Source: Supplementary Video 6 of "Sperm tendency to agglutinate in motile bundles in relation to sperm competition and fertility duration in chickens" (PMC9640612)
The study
The authors compare semen from Sharkasi (naked neck) and Dandarawi (normally feathered) roosters. They examine how sperm behave with one another, their swimming and their dimensions, and separately test paternity after mixed insemination and the duration of fertility.

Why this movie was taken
It belongs to a dilution series in which semen was extended with Lake and Ravie diluent from 1:1 to 1:200 (v:v). From its place in the text, this is Sharkasi semen at 1:60; the caption gives only the number, so strain and dilution are inferred. Single view, phase contrast on an inverted microscope, no fluorescent marker; colour has no meaning. Whether the sample is in still or flowing fluid, the magnification and the scale are not stated for this movie. The paper gives 30 frames per second for its sperm-movement recordings, but no clock is printed. The closing frame is a video-editing software logo, not data.

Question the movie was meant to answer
At this dilution, how are the sperm arranged relative to one another, and how do they move?

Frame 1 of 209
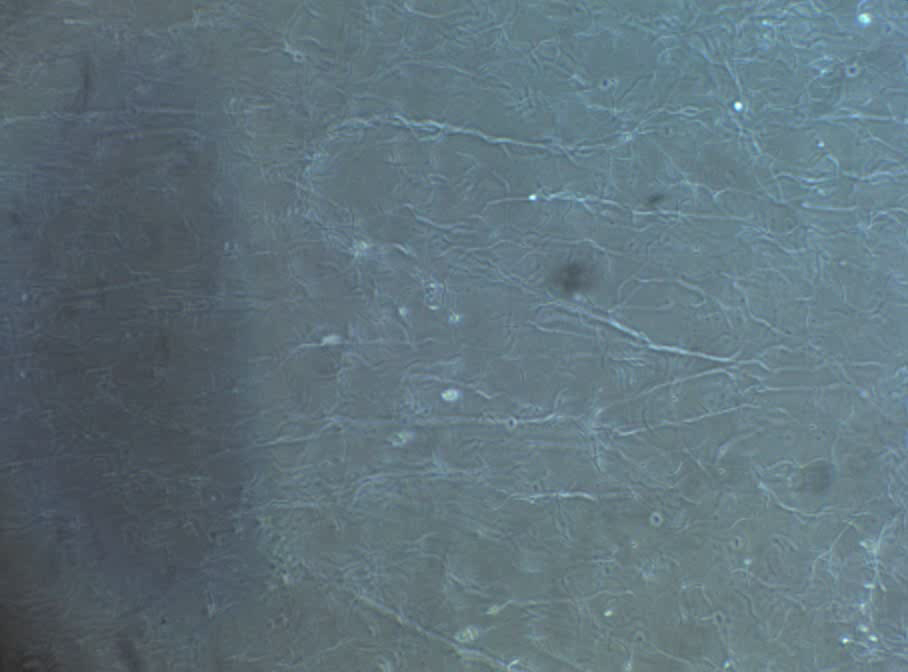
Rooster sperm are slender, thread-like cells: a narrow, slightly curved head tipped by an acrosome, a short mitochondrial midpiece, and a long flagellum whose dynein-driven bending pushes the cell forward. In the hen, they must reach the sperm storage tubules at the uterovaginal junction, where they can survive for days to weeks. Dilution increases the distance between cells and thins the seminal plasma, so the series probes whether sperm still associate when encounters are rarer and any plasma component is weaker.

At this presumed 1:60 dilution, the sperm are both single and gathered. Many fine, wavy threads lie separately, while others run side by side in thick, cable-like strands that taper, fray into thinner branches, curve round in one wide arc, and meet at knots. Because these cables are much thicker and longer than neighbouring threads, they are probably many sperm lying alongside and end to end. Many share a rough common axis, which could come from mutual alignment or from fluid drift. The bright rounded bodies may be other cells or debris. Faint threads continue into the shaded region, so its low contrast does not mean sperm are absent. One frame cannot show whether flagella are beating or bundles are advancing.

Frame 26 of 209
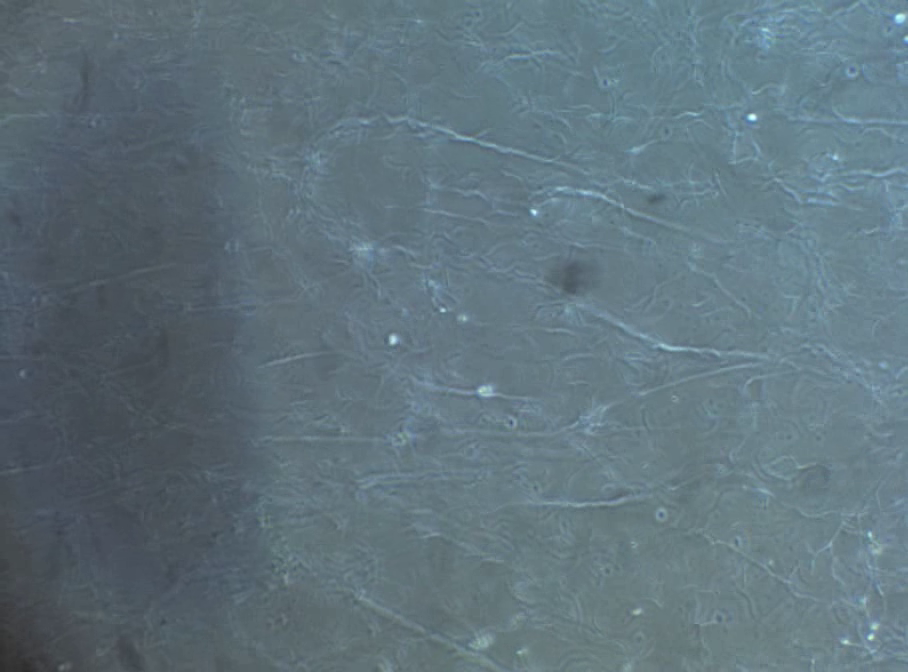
The sperm are motile, and their cables are being reworked rather than drifting as fixed objects. Beside the dark blur (a mark on the optics, not part of the sample), a strand that began with several loose branches becomes one smoother cord, and its junction with the lower strand shifts along the cord. Above it, a wavy, nearly level strand bows into an arch at one end and tilts at the other, while the large arc keeps its bend but loses its former connection on the far side. Probably, beating flagella pull neighbours into parallel through contact and shared fluid motion, so strands zip together in some places and peel apart in others; adhesion could also contribute.

The free rounded bodies all move in the same direction, but their distances differ more than fourfold, so they are not carried by one uniform flow; either local currents differ or nearby sperm push some of them. Small ring-like bodies that do not move at all are probably stuck to the glass, so they say nothing about the flow. Single threads rearrange too much between views to measure beat or speed, and net bundle advance is still unclear.

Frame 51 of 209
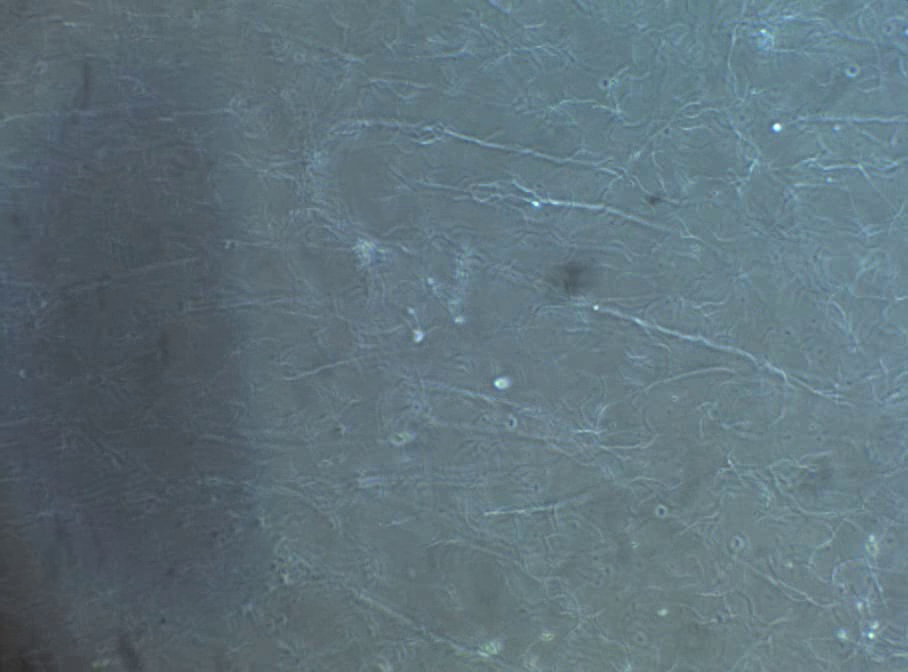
The cables behave like flexible ropes driven by their own cells: they straighten, pivot and fray within this short interval. Beside the dark blur, the kinked cord pulls almost straight while its far end swings away from its earlier course. It then turns wavy and splits at that end, and the lower strand that used to join it now stops short. The neighbouring arched strand also straightens, then opens into a loop beyond a small bright body that holds its place. Probably, sperm pushing along a shared axis stretch a bundle, while unequal thrust or uncoordinated beating bends it and peels members off.

The free bright bodies keep drifting one way, yet the bright segment of a lower strand shifts the opposite way. That favours self-propulsion over passive carriage, though different sperm entering focus could mimic it. A long level strand has largely dispersed, whereas the wide arc persists, so stability differs among bundles.

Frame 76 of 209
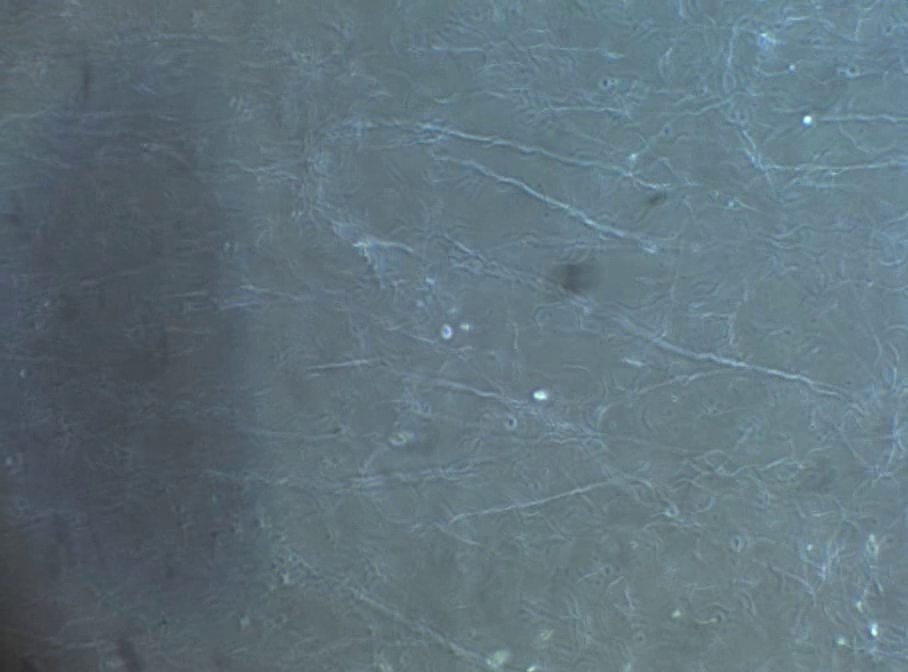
A bright, rounded body lodged in the strand above the dark blur is now carried rapidly along it. After a slow start the body travels to the strand's far end, covering roughly three times the distance of the free bodies drifting the same way. The loop behind it straightens into a taut cord, while the strand ahead thins and disperses, leaving the body at the leading end. The strand's rear end does not follow; it slips slightly back toward the arc. The bundle as a whole is therefore not shown to advance. Probably, sperm beating along the shared axis drive the body forward and draw the cells behind it into line, though faster local flow could do the same.

The cord below the dark blur also carries its thick section forward, with its fork narrowing and a fainter strand left behind. It moves at about the free bodies' pace, so drift could account for much of this. The wide arc persists, though its lower knot spreads into branches, so moving and stationary assemblies coexist.

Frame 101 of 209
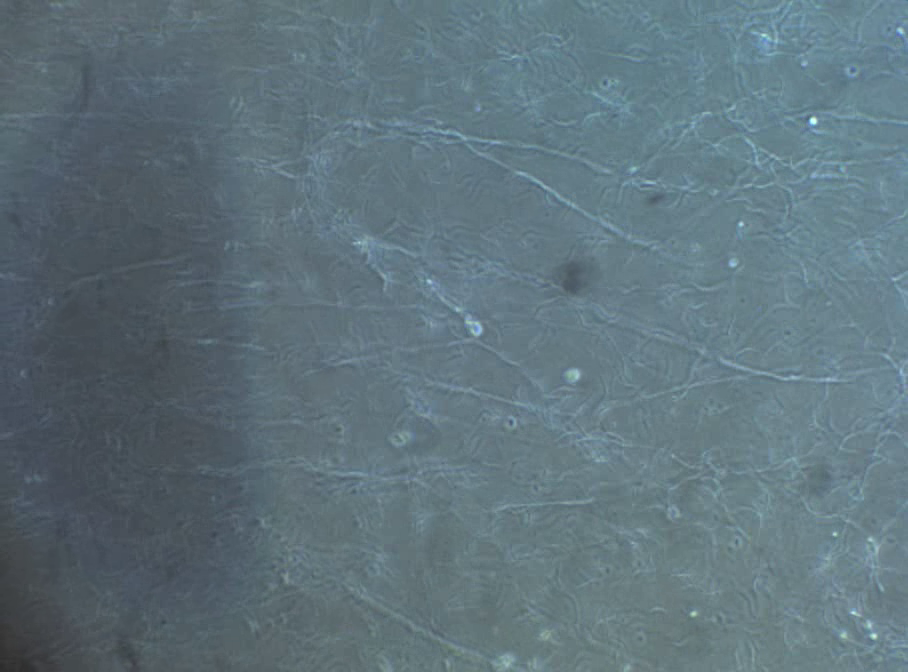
Sperm bundles are now joining and splitting within the same assembly, while the body that surged along one of them comes free. The cord above the dark blur starts with its rear end separate from the strand above it; that gap closes about midway, and the two leave the persistent arc as one stem that forks. Probably, sperm in neighbouring bundles align and pack together where they touch. The rounded body passes the cord's leading end early in the interval, around frames 78-82, and travels on without the cord, slowing toward the pace of the free bodies. It was therefore cargo moving along the bundle and not a fixed part of it, so its surge does not measure the bundle's own speed. On the upper branch, a bright knot keeps its place along the strand, and beyond it the strand splays into branches.

Below the arc's knot, scattered fragments become a fairly continuous strand running through a drifting rounded body and beyond it. Sperm may be aligning along a path there, though cells entering focus could contribute. Elsewhere, the cord below the blur bends level at its far end, and the junction on the far side loosens into a tangle, so bundling remains local and reversible.

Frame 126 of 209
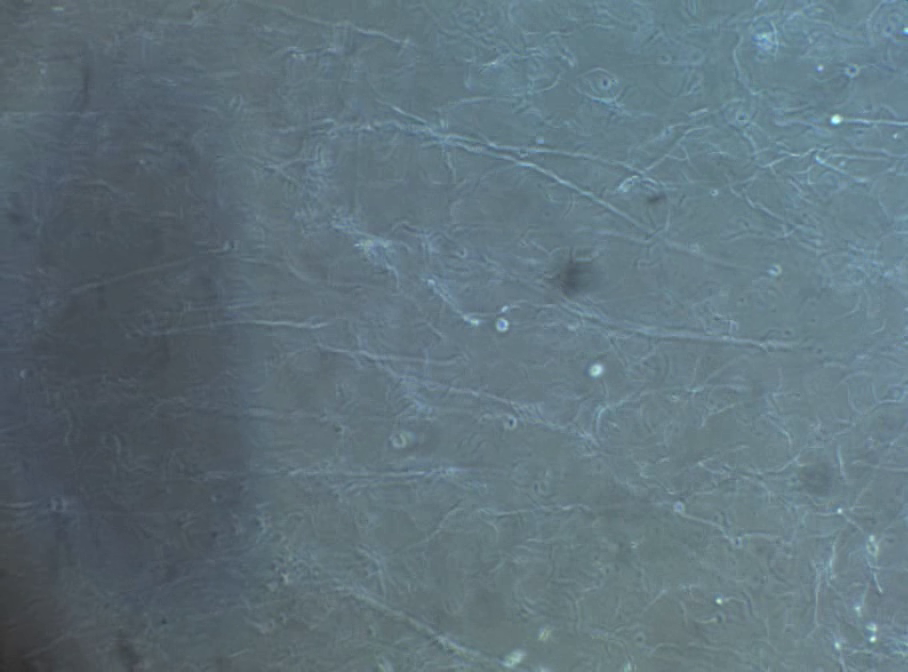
The cord below the dark blur breaks in two, showing that these bundles hold together weakly along their length. Its leading part first kinks, then forms a sharp V, separates as a wavy strand and fades or leaves focus. The rear part straightens, and its front end pushes forward only late in the interval. Probably, uneven thrust along the chain buckles the weakest stretch, and the released trailing cells then align without being pulled about by the front; loss of adhesion or a change in focus could contribute.

The strand below the arc's knot also breaks up. Its bright stub stays put while the rounded body moves off at the free bodies' pace, so that body was probably drifting past rather than incorporated. The arc's bend becomes patchy, leaving a loose rear end on the upper stem. The body released earlier from the upper cord hardly moves at first, then drifts nearly twice as far overall as a free body nearby, with no bundle around it. Unequal pace alone therefore does not prove that a bundle is propelling something; local currents or unseen single sperm can also produce it.

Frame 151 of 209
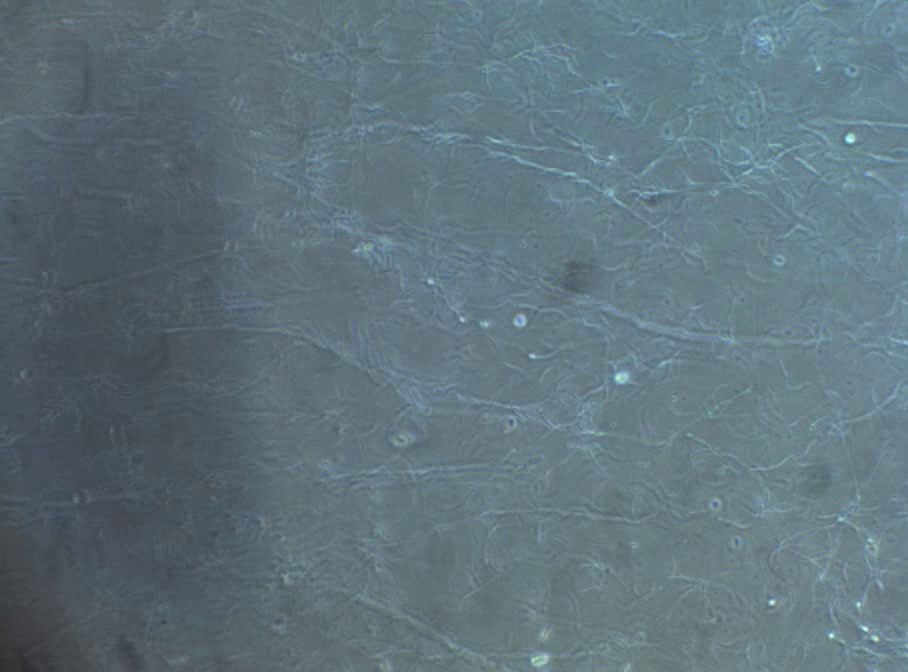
The sperm assembly is linking strands into longer cables while another bundle comes apart. A level strand and a separate strand below it, both on the shaded side of the field, meet around the middle of the interval and become one long cord that curves through a knot of cells. Past the forked stem, a strand extends between the lower branch and a tangle that now radiates from a knot. Probably, sperm align where bundle ends overlap; adhesion could help hold them. The lower branch advances early, then kinks and thins, consistent with cells peeling away under unequal thrust.

Another bright point, different from the body released earlier, begins just beside the upper branch. Around the middle of the interval it merges with the branch, with fine threads converging on it from behind, and it then stalls near the branch's end. If it is the same point throughout (it is lost for a moment), it covers more than three times the distance of a free body nearby. This looks like sperm swimming into a bundle and joining it, but local currents remain possible because free bodies also take diverging paths. The thick cord below the large dark blur sags, but its front barely advances.

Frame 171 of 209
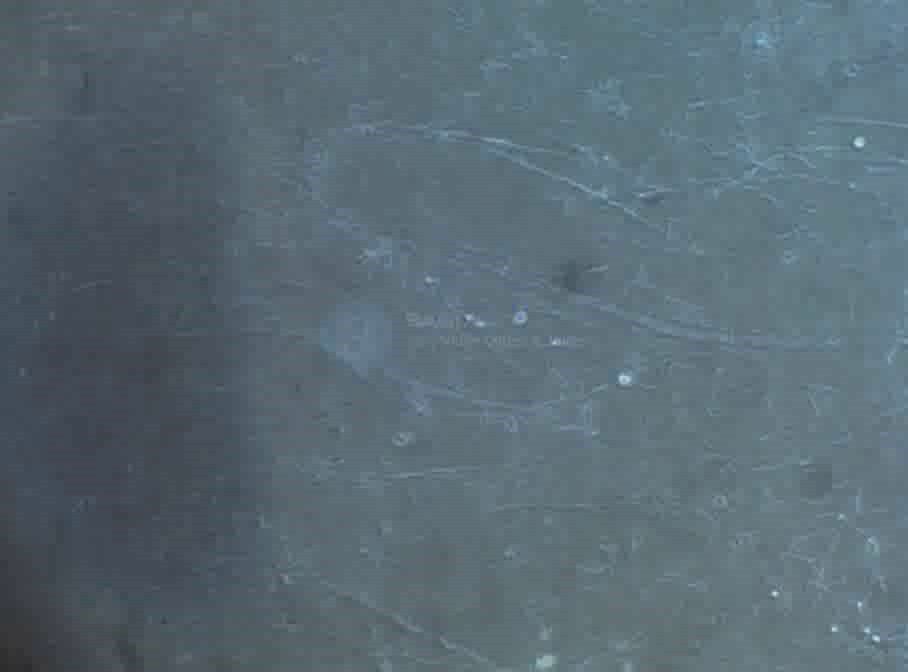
The sperm show only brief further movement, up to frame 158; a single held image then stands before the recording fades into the closing logo, so the vanishing threads reflect image loss and do not show sperm dispersing or stopping.

In the live part, the forked stem's lower branch pulls from a kinked course into a nearly straight cord, so such kinks are reversible. Probably, sperm pushing along a shared axis put it back under tension, though shifting fluid could also straighten it. The bright point that joined the upper branch barely moves, so it stays stalled where it joined.

Below the arc's knot, a small bright point with a thread attached advances several times farther than the free rounded bodies nearby, which favours active swimming over shared drift. Its thread appears ahead of it at first and behind it afterwards, so which end leads is uncertain. Two neighbouring bright points draw together, again suggesting locally different movements. The arc and main cords persist to the end, so at this presumed dilution motile sperm still form bundles alongside separate cells, but their long-term stability remains untested.

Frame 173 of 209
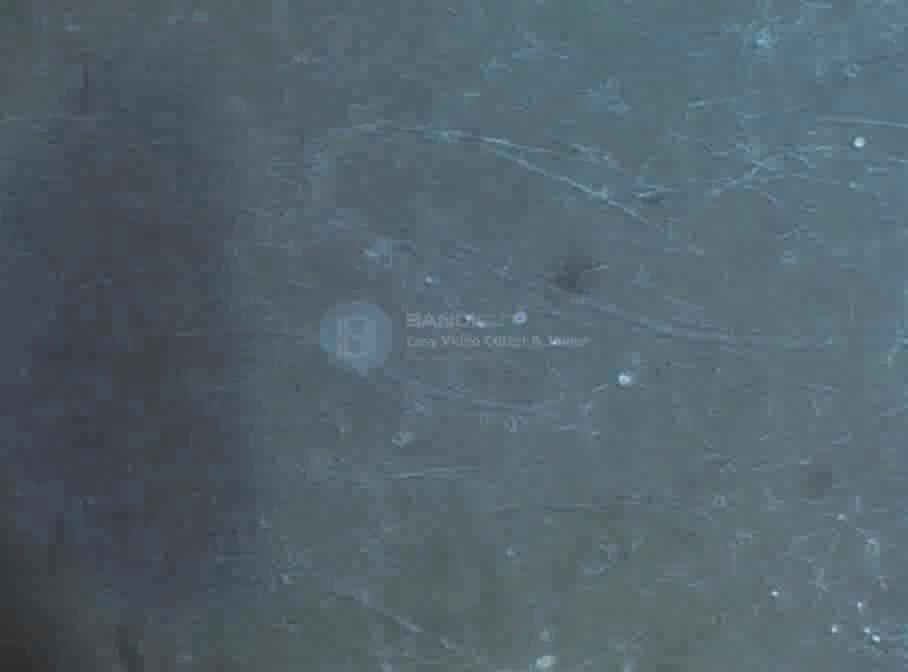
The sperm show no visible change over this interval. The forked stem, the cord past the dark blur and the free rounded bodies all keep their positions while the closing logo strengthens over them. The arc's bend and the thinner strands grow faint in place, without bending, splitting or moving off, so this is the fade-out and not cells leaving their bundles. Because even the bodies that had been drifting are fixed, the stillness probably comes from a held final image and says nothing about whether the flagella stopped beating.

The evidence on behaviour therefore ends with the earlier live frames: at this presumed dilution, motile sperm form bundles that join, buckle, break and straighten, alongside separate cells. Whether adhesion, mutual alignment through swimming or local flow holds those bundles together remains unresolved by this movie.

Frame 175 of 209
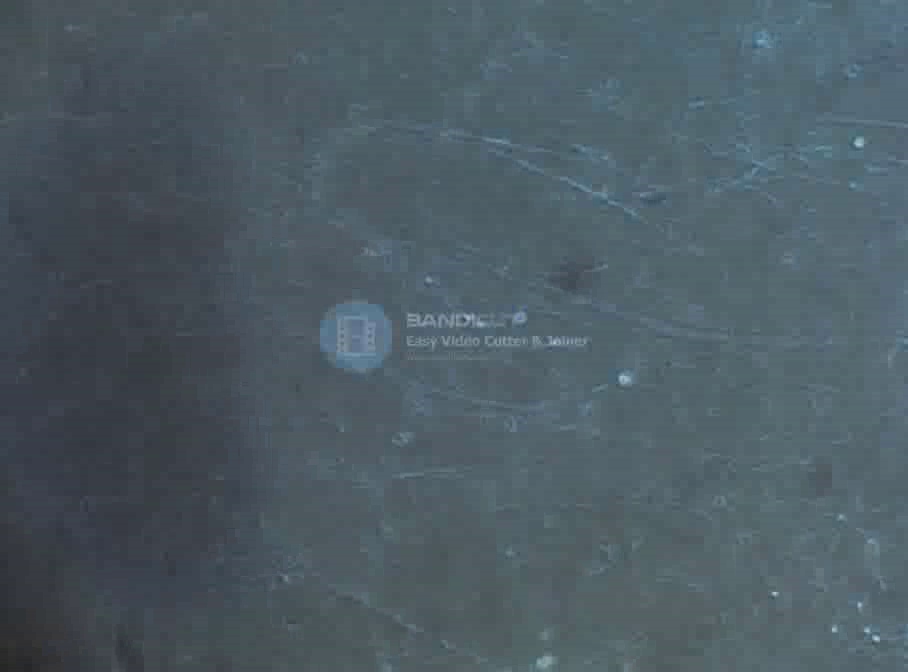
The sperm do not visibly move or rearrange here. The forked stem keeps the same fork and nearly straight lower branch, the cord past the dark blur keeps its gentle bend, and the free rounded bodies stay in place while the closing logo strengthens. Live flagella and even passive drift would probably have shifted something, so this still fits a held final image and does not show sperm becoming immotile.

The arc's bend and the fine threads beside the shaded region fade where they lie, while the thicker strands stay readable. Low-contrast single cells are therefore lost before bundles as the image fades, so the apparent share of bundled sperm at this point should not be taken as a change in how they associate. Nothing here adds to or weakens the earlier picture of reversible bundling.

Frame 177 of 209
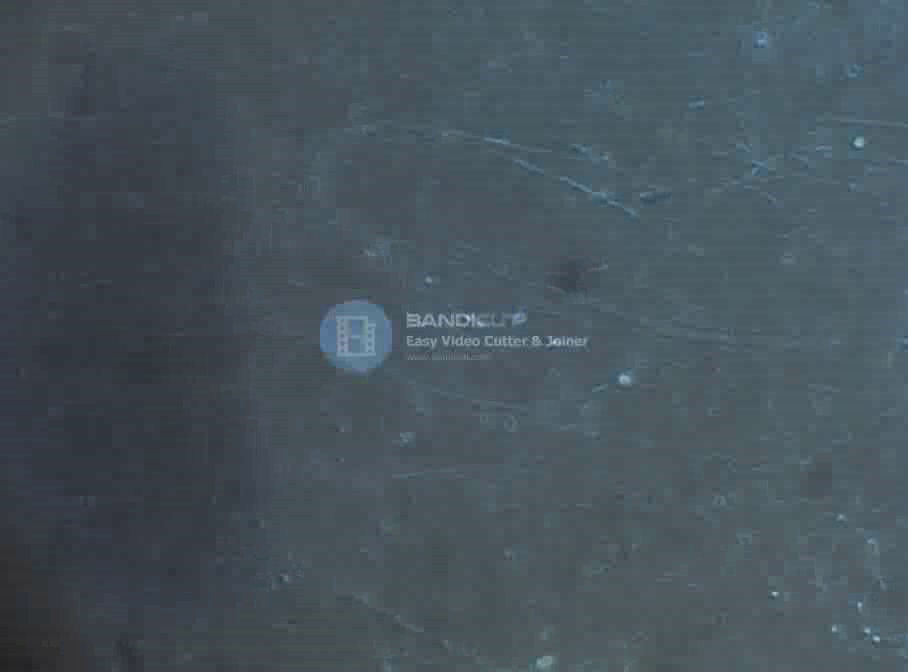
The sperm again show no movement or rearrangement that can be trusted. The free rounded bodies, the cord past the dark blur and the tangle beyond the fork all keep their positions as the closing logo strengthens.

The forked stem's lower branch now looks separated from the stem and broken into short pieces, but this should not be read as sperm peeling apart. Its remaining pieces lie along the same line as before, with no recoil, bending or drift of the freed ends like that seen when the live cord broke. The gap opens between one frame and the next as fine detail is lost across the whole fading image, so fading and compression probably explain it.

The last note said thicker strands outlast the fine threads; now even bundles lose their apparent continuity, so neither bundle length nor connections can be judged from here on.

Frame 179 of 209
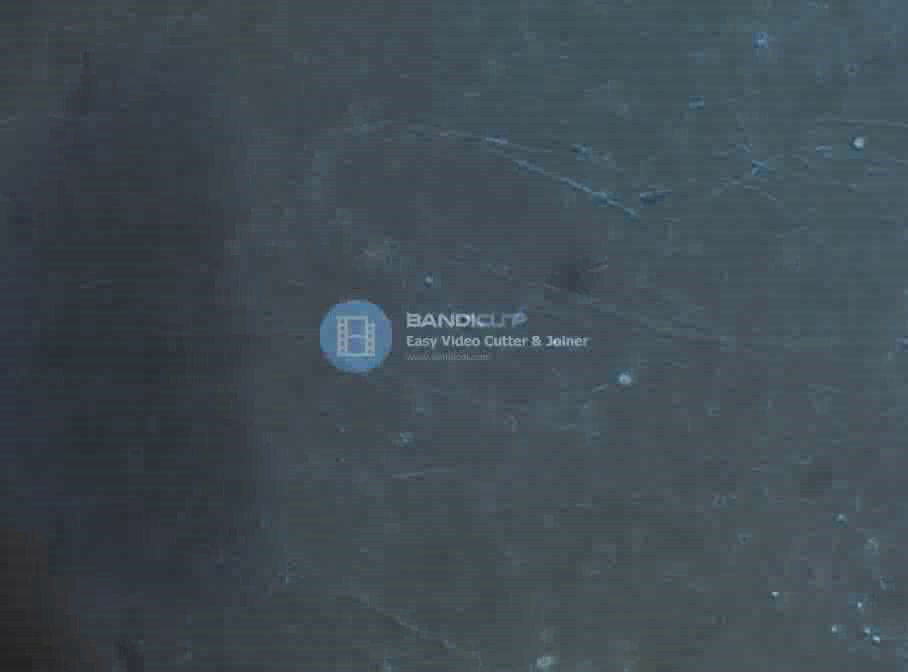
The sperm still show no movement that can be trusted. The free rounded bodies, the tangle beyond the fork and the cord past the dark blur keep their positions as the image fades.

The forked stem's lower branch, which looked broken into pieces in the last note, now reads as a more continuous line along the same course. No cells slide in to close the gap and the branch does not bend, so this supports the view that the break came from fading and compression and was not sperm separating and then rejoining.

The opposite happens below the arc: a short, nearly level strand loses its far half, and the strand above it almost vanishes, both without shifting. Those sperm are probably losing contrast in a held image, so neither change tells us about adhesion, alignment or flagellar beating.

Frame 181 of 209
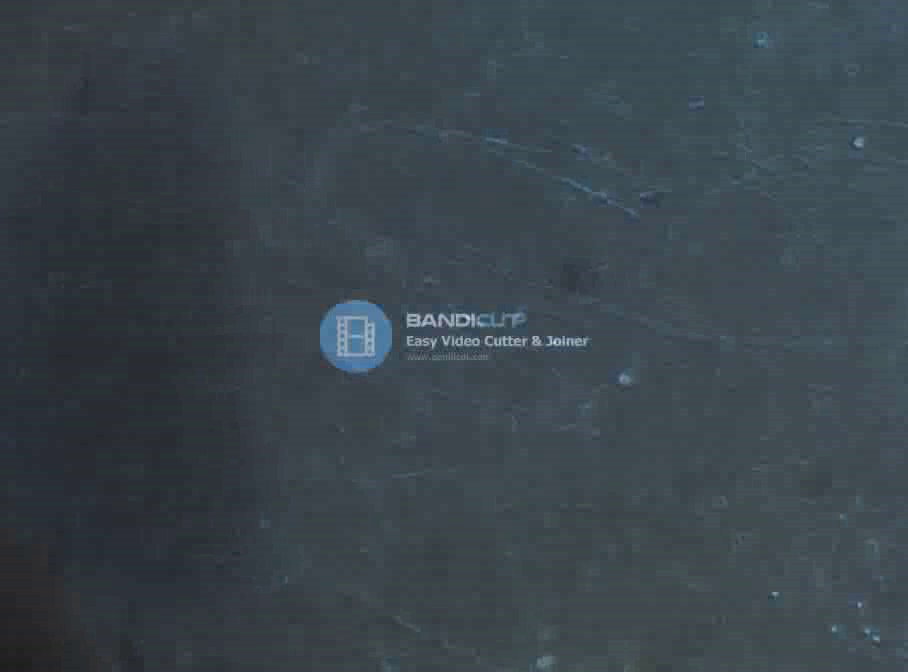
The sperm again show no movement or rearrangement that can be trusted. The fork's two tips, the larger free rounded bodies and the cluster of bright points below them all hold their positions as the image fades.

The tangle beyond the fork loses its central knot and most of its radiating strands in a single step late in the interval. This should not be read as sperm releasing one another: no strand swings, recoils or swims away, and only faint traces remain along the old courses. A small bright body near the end of the arc's lower side almost vanishes in place at the same step, as does the thread beside a larger rounded body. Such a simultaneous loss from unrelated structures fits fading and compression, not a shared response of the cells.

Even dense knots are now unreliable, so the live frames remain the only evidence for bundling and motility.

